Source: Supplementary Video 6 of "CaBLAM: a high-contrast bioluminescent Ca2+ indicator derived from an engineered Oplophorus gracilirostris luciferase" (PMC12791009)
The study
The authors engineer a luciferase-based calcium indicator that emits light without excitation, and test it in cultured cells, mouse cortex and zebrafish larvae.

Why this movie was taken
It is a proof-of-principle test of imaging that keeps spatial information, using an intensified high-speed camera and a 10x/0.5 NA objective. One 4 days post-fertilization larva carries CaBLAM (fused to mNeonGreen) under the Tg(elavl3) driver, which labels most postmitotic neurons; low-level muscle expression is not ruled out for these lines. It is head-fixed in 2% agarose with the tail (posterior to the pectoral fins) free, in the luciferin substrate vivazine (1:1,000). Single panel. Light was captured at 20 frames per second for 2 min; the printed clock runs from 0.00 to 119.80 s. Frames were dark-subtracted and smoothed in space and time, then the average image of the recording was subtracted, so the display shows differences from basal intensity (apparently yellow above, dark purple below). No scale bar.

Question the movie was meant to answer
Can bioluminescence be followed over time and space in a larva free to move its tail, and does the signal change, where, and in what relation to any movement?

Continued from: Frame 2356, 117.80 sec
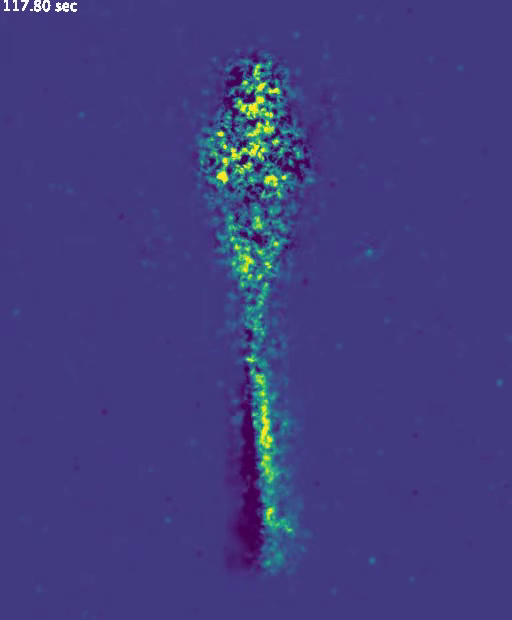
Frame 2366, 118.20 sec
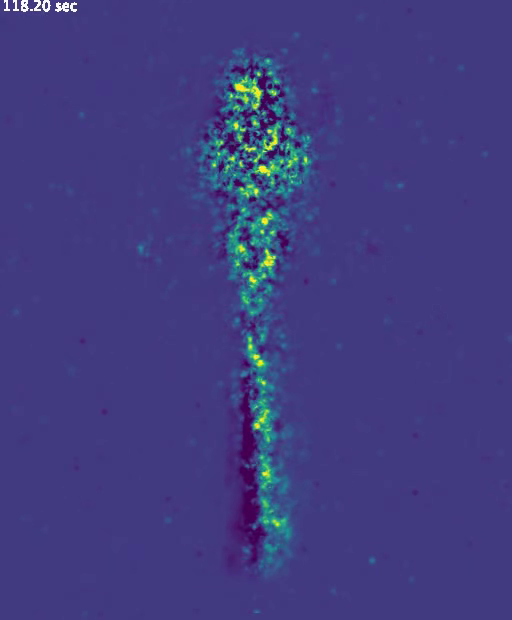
The larva's tail has nearly stopped easing out of its held bend. It stays on the same side, a little under half a tail-width out, with the empty strip only slightly narrower and light starting to re-enter it near the tip. A nearly still tail that has not straightened suggests that trunk muscle on that side keeps some residual tension, or that passive recoil is weak near the midline.

CaBLAM's narrow mid-tail line breaks into dimmer beads by 118.20 s. Calcium clearance from spinal cells could begin this way, but more basal light is subtracted as the tail nears its usual place, so the dimming is not clean evidence of recovery. The caudal hindbrain and rostral trunk, brightest at about 118.0 s, have lost only about a tenth of their light, so most of the calcium probably remains there.

The dark head flank has largely gone, so the slight roll is probably subsiding, yet the head as a whole stays well above its resting level and has only begun to dim. That makes roll a weaker explanation for the head's brightening. The individual clusters have changed place, so no particular group of brain neurons can be singled out.

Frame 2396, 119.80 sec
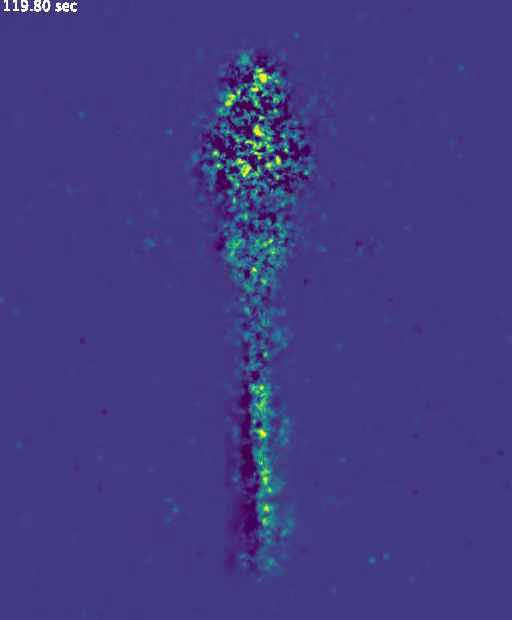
The spinal axis and brain are clearing calcium while the larva keeps a slight bend. Between 118.20 and 119.80 s, CaBLAM emission in the caudal hindbrain and rostral trunk falls from bright patches to a dimmer, diffuse glow, about half its peak. These parts barely move now, so this is cleaner evidence of recovery than the mid-tail dimming. It is slower than after the 14 s bout, when the same region lost most of its light within 2 s; the preceding beats at 116 s or continued drive holding the bend could prolong the load.

The tail hardly moves toward its resting line, and the empty strip persists. The larva may have settled into a slightly bent posture, through residual muscle tone or a small body shift. The beaded line beside the strip may include lingering spinal calcium, but displacement also brightens it.

The midbrain-hindbrain light sinks close to its earlier resting level by 119.6 s, and the forebrain dims later. Across the recording, repeated axial brightening accompanies movement, most convincingly when glow outlasts displacement. It is large with the two vigorous movements and small with the weaker ones, and only the vigorous ones clearly brighten the head. The cellular source remains unresolved.

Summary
In this larva's elavl3-driven neurons, CaBLAM makes light from the supplied luciferin and works faster when calcium binds. Firing neurons admit calcium, so active spinal circuits should brighten as they drive trunk muscle. After two small beats near 7.5 and 11.6 s, the tail swung vigorously at 14.0 s, leaving a dark silhouette at its usual position. By 14.6-14.8 s it was back in line, yet light formed a nearly continuous band along the trunk and tail. The region just behind the head lost most of this within about 2 s; the mid-tail held a plateau to about 20.6 s and reached baseline only near 35 s. Small movements near 44.6, 71, 83, 95 and 109 s each gave a small axial rise that cleared within a few seconds. Beats at 116.2 s led to a second vigorous swing at 117.2 s, which ended in a one-sided bend, held to the end of the recording, with rostral light declining. Individual brain clusters came and went within about 0.4 s, but the head as a whole brightened for one to two seconds with both vigorous movements.

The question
The movie answers it partly. Bioluminescence can clearly be followed over time and space in a larva whose tail moves freely: 117.20 s shows the tail absent from its resting line, and 119.80 s shows it displaced. The signal changes mainly along the caudal hindbrain, trunk and tail, around every clear movement. The best evidence for calcium is light that outlasts displacement, at 14.6-20 s, 45.2-45.6 s and 85.20 s, set against quiet frames such as 58.80 s. The head also brightens around 14.4-16 s and 117.4-119 s, but not clearly with the small movements. Timing order and cell type remain unresolved: displacement, slight head roll, possible muscle expression, photon noise and subtraction of an average that includes the movements all confuse the reading. Brain regions are named from position alone. Only nine movement episodes, two of them vigorous, were seen in one fish.

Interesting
1. After the 14 s bout, the region behind the head recovered mostly within 2 s, but the mid-tail stayed near 70 per cent of its peak for about 5 s, then faded over some 15 s. After small movements the same mid-tail cleared in a few seconds or less. Caudal cells may receive larger calcium loads, clear them more slowly or keep firing; muscle could also contribute. Confidence is high for the difference, low for the cause. Compare neuron-only and muscle-only CaBLAM lines, and record motor nerves with the muscle paralysed.

2. Axial light was strong with the two movements that carried the tail far away and about a third as strong or less with the smaller ones. This could reflect how many spinal neurons fired, or for how long. Confidence is moderate, as vigour was judged only from the missing tail. Film the tail at several hundred frames per second under infrared light, with calcium-insensitive luciferase as a control.

3. The head brightened with both vigorous movements, and once, at 99.0-99.2 s, briefly with the tail still. Motor commands, sensory feedback or arousal could drive this; head roll or photon noise could imitate it. Confidence is moderate for the rise, low for the cause. Repeat with calcium-insensitive luciferase and a reference image of the brain.

4. Fast beating gave way to a slow, held bend (117.6-119.8 s). Sustained one-sided motor drive, residual muscle tension or a body shift could explain it. Confidence is high for the posture, low for the cause. Record motor nerves on both sides, or muscle activity, during held bends.

